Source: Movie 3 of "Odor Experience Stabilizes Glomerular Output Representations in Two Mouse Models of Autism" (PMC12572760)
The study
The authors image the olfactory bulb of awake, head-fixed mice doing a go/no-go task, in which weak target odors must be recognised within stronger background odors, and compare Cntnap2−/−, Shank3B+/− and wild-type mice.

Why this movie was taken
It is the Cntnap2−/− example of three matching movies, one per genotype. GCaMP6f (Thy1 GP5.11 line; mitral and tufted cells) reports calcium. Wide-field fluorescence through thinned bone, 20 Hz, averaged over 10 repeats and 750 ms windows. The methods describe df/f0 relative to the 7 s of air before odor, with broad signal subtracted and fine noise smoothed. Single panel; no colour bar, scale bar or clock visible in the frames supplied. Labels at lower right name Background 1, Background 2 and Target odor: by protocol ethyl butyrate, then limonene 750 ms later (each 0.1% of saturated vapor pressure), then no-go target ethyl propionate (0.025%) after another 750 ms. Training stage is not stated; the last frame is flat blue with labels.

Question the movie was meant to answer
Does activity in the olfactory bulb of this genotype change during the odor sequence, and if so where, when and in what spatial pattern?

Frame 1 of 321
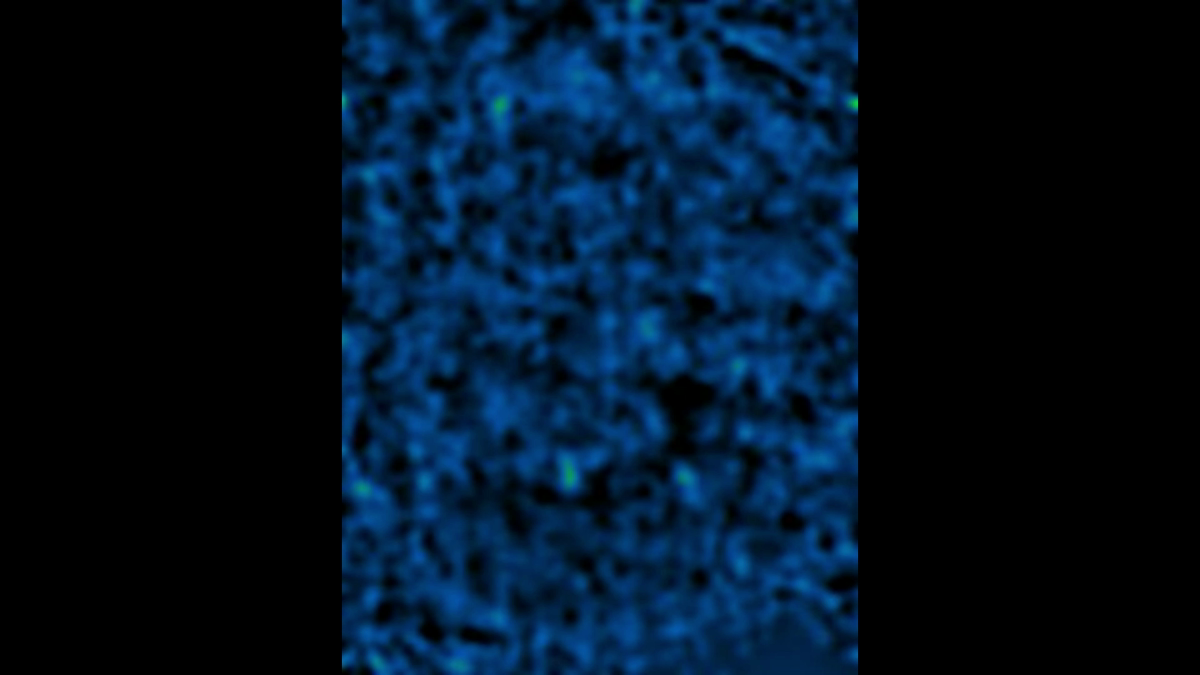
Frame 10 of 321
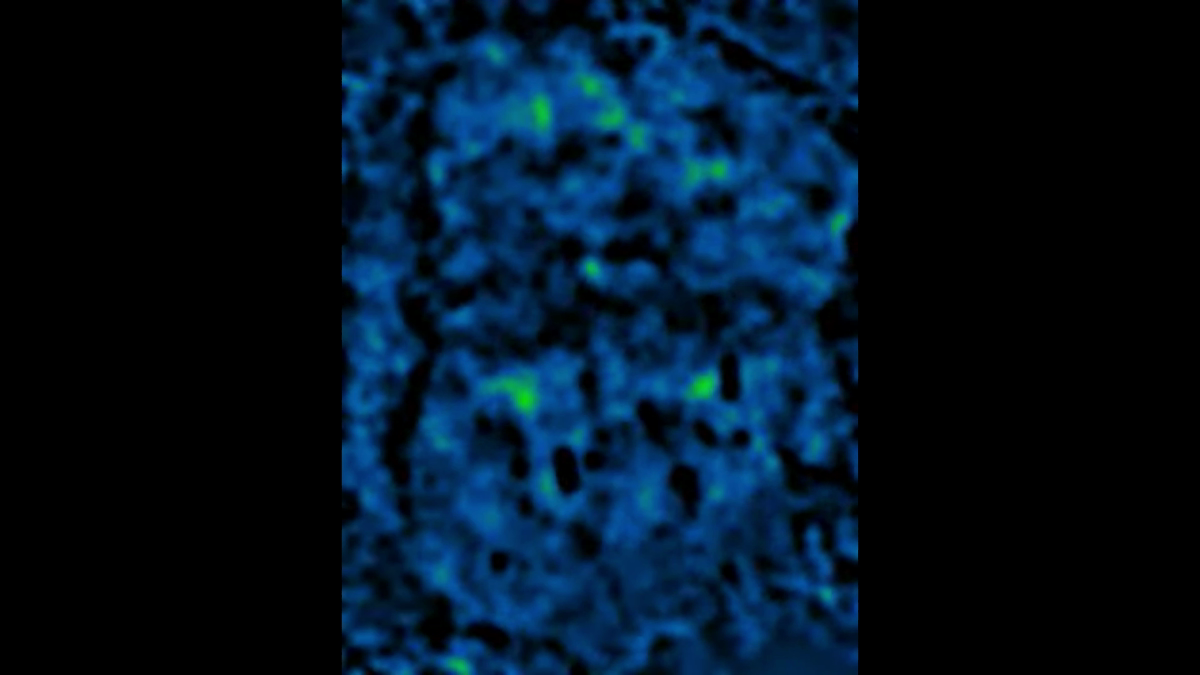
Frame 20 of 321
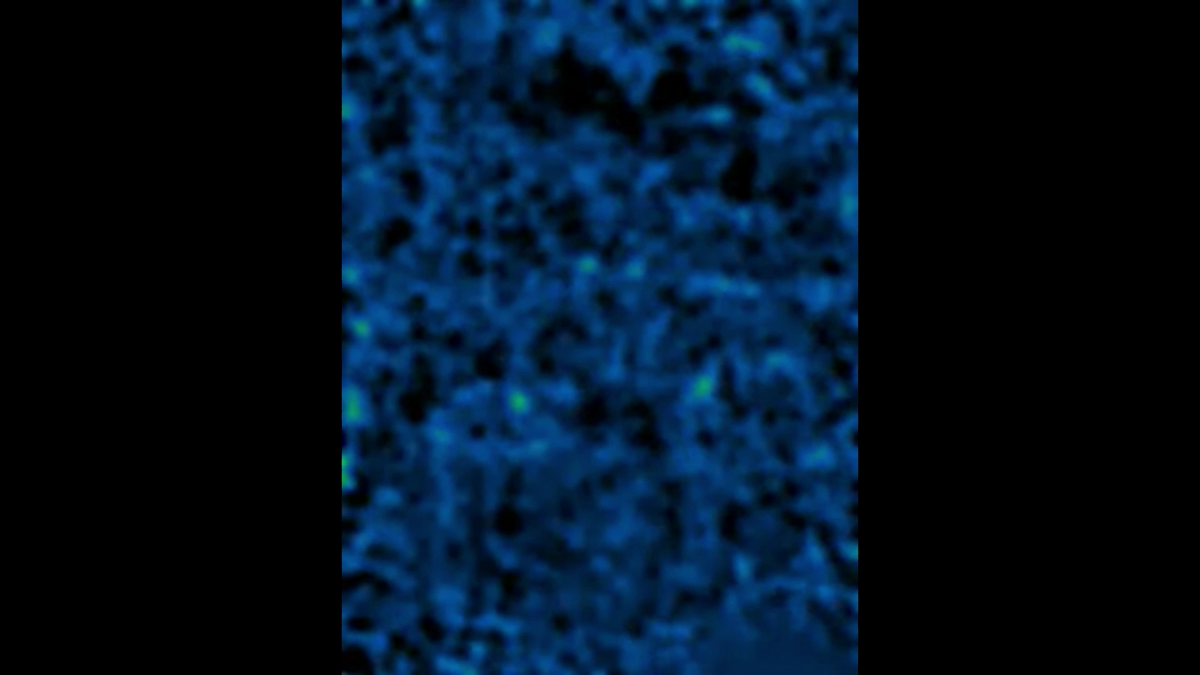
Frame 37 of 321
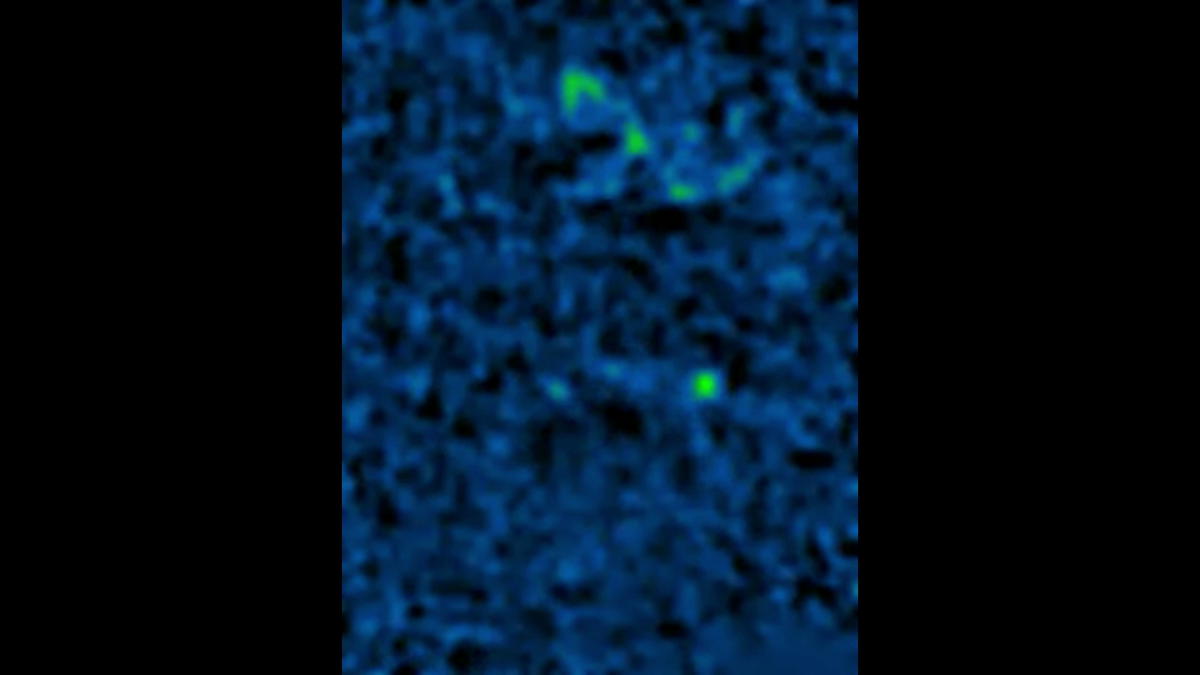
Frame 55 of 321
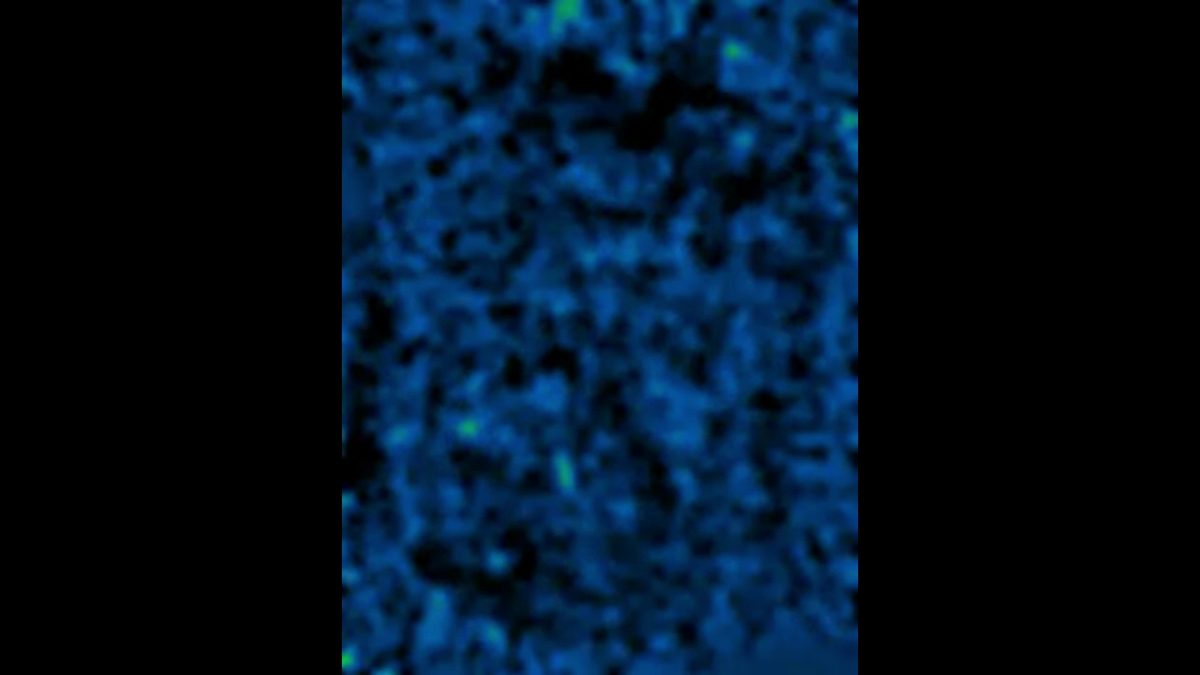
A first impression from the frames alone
The slow pre-odor rhythm runs on through the first odor response, then changes phase after the target label. SEEN: Patch activity is strong near 9, 44, 77, 112 and 150, almost evenly spaced, so Background 1 hardly disturbs the sequence. It then returns faintly near 176, more strongly near 196-200, and strongly at 228-242 and 269-274. Simple continuation would put peaks near 185, 220 and 255, but at 222 and 256 the patch site is dark. INFERENCE: A trial-locked rhythm may have been shortened or reset for one or two cycles around the time when target information arrives, for example by a change in sniffing or arousal. This matters because the regular cycle (about 0.8 s) nearly equals the odor step, so ordinary cycles can pass for odor responses. The 176 peak is weak and the number of cycles is small.

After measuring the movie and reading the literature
Breathing-like rhythm; target reset not shown
In this ten-trial average a slow pulsing of the mouse olfactory bulb, near the pace of quiet breathing, does fall out of step with its early beat, but a gradual slowing fits about as well as a reset, and averaging ten unsynchronised trials can produce either by chance.

What would settle this, single trials with airflow and trials without target, is not available. What follows concerns one ten-trial average from one mouse.

Before odor, a patch of the upper olfactory bulb brightens about every 0.8 s. The first reader saw this beat run through the first odor and then, after the target label, fall out of step. That is in the pixels: peaks at frames 10, 42, 76, 110, 147, 175 (weak), 196, 230 and 273, and darkness near 222 and 256. One cycle does nearly match one odor step of 750 ms.

The inference of a reset is weaker. It assumes an unchanged period, yet over all bulb pixels the period is 0.80 s before odor and 0.95 s later. Slowing of that size alone puts the patch in antiphase by about frame 220. A longer later period is fitted in 10 of 10 sub-areas, with its change before the target label in all ten. The lower odor focus beats evenly through target arrival. Over all pixels slowing fits slightly better than a jump (57.4% against 54.6%).

The measurements do not all agree with slowing. A jump fits better in 7 of 10 sub-areas, usually narrowly, and in 5 of 10 it falls 0.6 s after the target label; in 3 it falls before any odor. In the Shank3B movie a jump also wins, but before target; the WT movie has no clear rhythm. The two accounts are not separable here.

Nor is either beyond chance. When I averaged ten unsynchronised pulse trains of steady mean rate, 10-18% gave a comparable slowing, 30-38% a jump gain of at least 0.15, and 41-64% of those that began regular later drifted half a cycle. The variabilities were assumed, and some real gains exceed these thresholds.

The likely source is breathing. The authors set their light by respiration-synchronised fluorescence; plotted baseline sniff rates reach down to 1-1.5 per second; respiration-linked wide-field mitral/tufted signals are known. This identification is inferred. Edge and spot flicker shows that movement or vessels may contribute. Mean sniff rates in the paper do not fall with odor, which speaks against a true slowing.

All main and extended figures were opened. None plots phase; averaged plots carry similar uncommented ripple, and 750 ms images would hide it. The useful caution remains: breathing ripple can pass for an odor step. A target-locked phase change is not supported.

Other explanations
1. A true phase reset or short cycle after target (about 10%). For: intervals 147-175-196; jump placed at image 81 in 5 of 10 sub-areas. Against: the other 5 place it elsewhere, 3 of them before odor; not at target in Shank3B; the all-pixel fit prefers slowing; the null produces jump-like gains of 0.15 or more in 30-38% of averages.
2. A genuine odor-driven slowing of sampling (about 8%). For: longer later period in 10 of 10 sub-areas, change point near the first odor response. Against: 10-18% of null averages do the same with a gain of at least 0.18; sniff rates in the paper stay level or rise.
3. Movement or blood-vessel signal as the main source (about 10%, more as contributor). For: bulb edges and small elongated spots flicker, some in antiphase. Against: glomerulus-like layout of the patch. Not excluded without raw fluorescence; such movement could itself follow breathing.
4. Display or editing artefact (about 2%). Image cadence is uniform and no splice was seen.

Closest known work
PMC3610170 (opened, passages) is nearest: wide-field mitral/tufted calcium in awake head-fixed mice is modulated with respiration, also outside responding glomeruli, and the authors argue against simple haemodynamics. Same: signal, state, rhythm source. Differs: measured sniffs, GCaMP2, no odor sequence or autism model.
PMC7378796 (opened, passages): glomeruli lock to the sniff cycle without odor in awake and anesthetized mice; differs in alignment to measured inhalations and two-photon imaging.
PMC9925783 (opened, passages): same laboratory and task; WT sniff rate rises 2.18 to 4.23/s through the steps, Cntnap2 3.29/s at target; rates, not phase.
PMC13339859 (abstract only): breathing reset with single food sniffs.
Left as new: only an untested phase or rate change in one averaged movie.

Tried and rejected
Constant-period fit: 39.8% over all pixels, clearly worse than either change model. Jump with the pre-odor period held at 16 images: 46.5% over all pixels, 68.9% in the patch. My own first claim that slowing beats a jump was narrowed: it holds for pooled pixels but in only 2 of 10 sub-areas. Hilbert periods in the patch for images 69-95 disagreed (0.51 s broad, 1.21 s core) and were not relied on. A 750 ms running mean of this movie was rejected: a deep 0.8 s cycle and adjacent-image correlation of 0.82 do not fit it. Peak lists from the leading pre-odor component of the other movies were irregular.

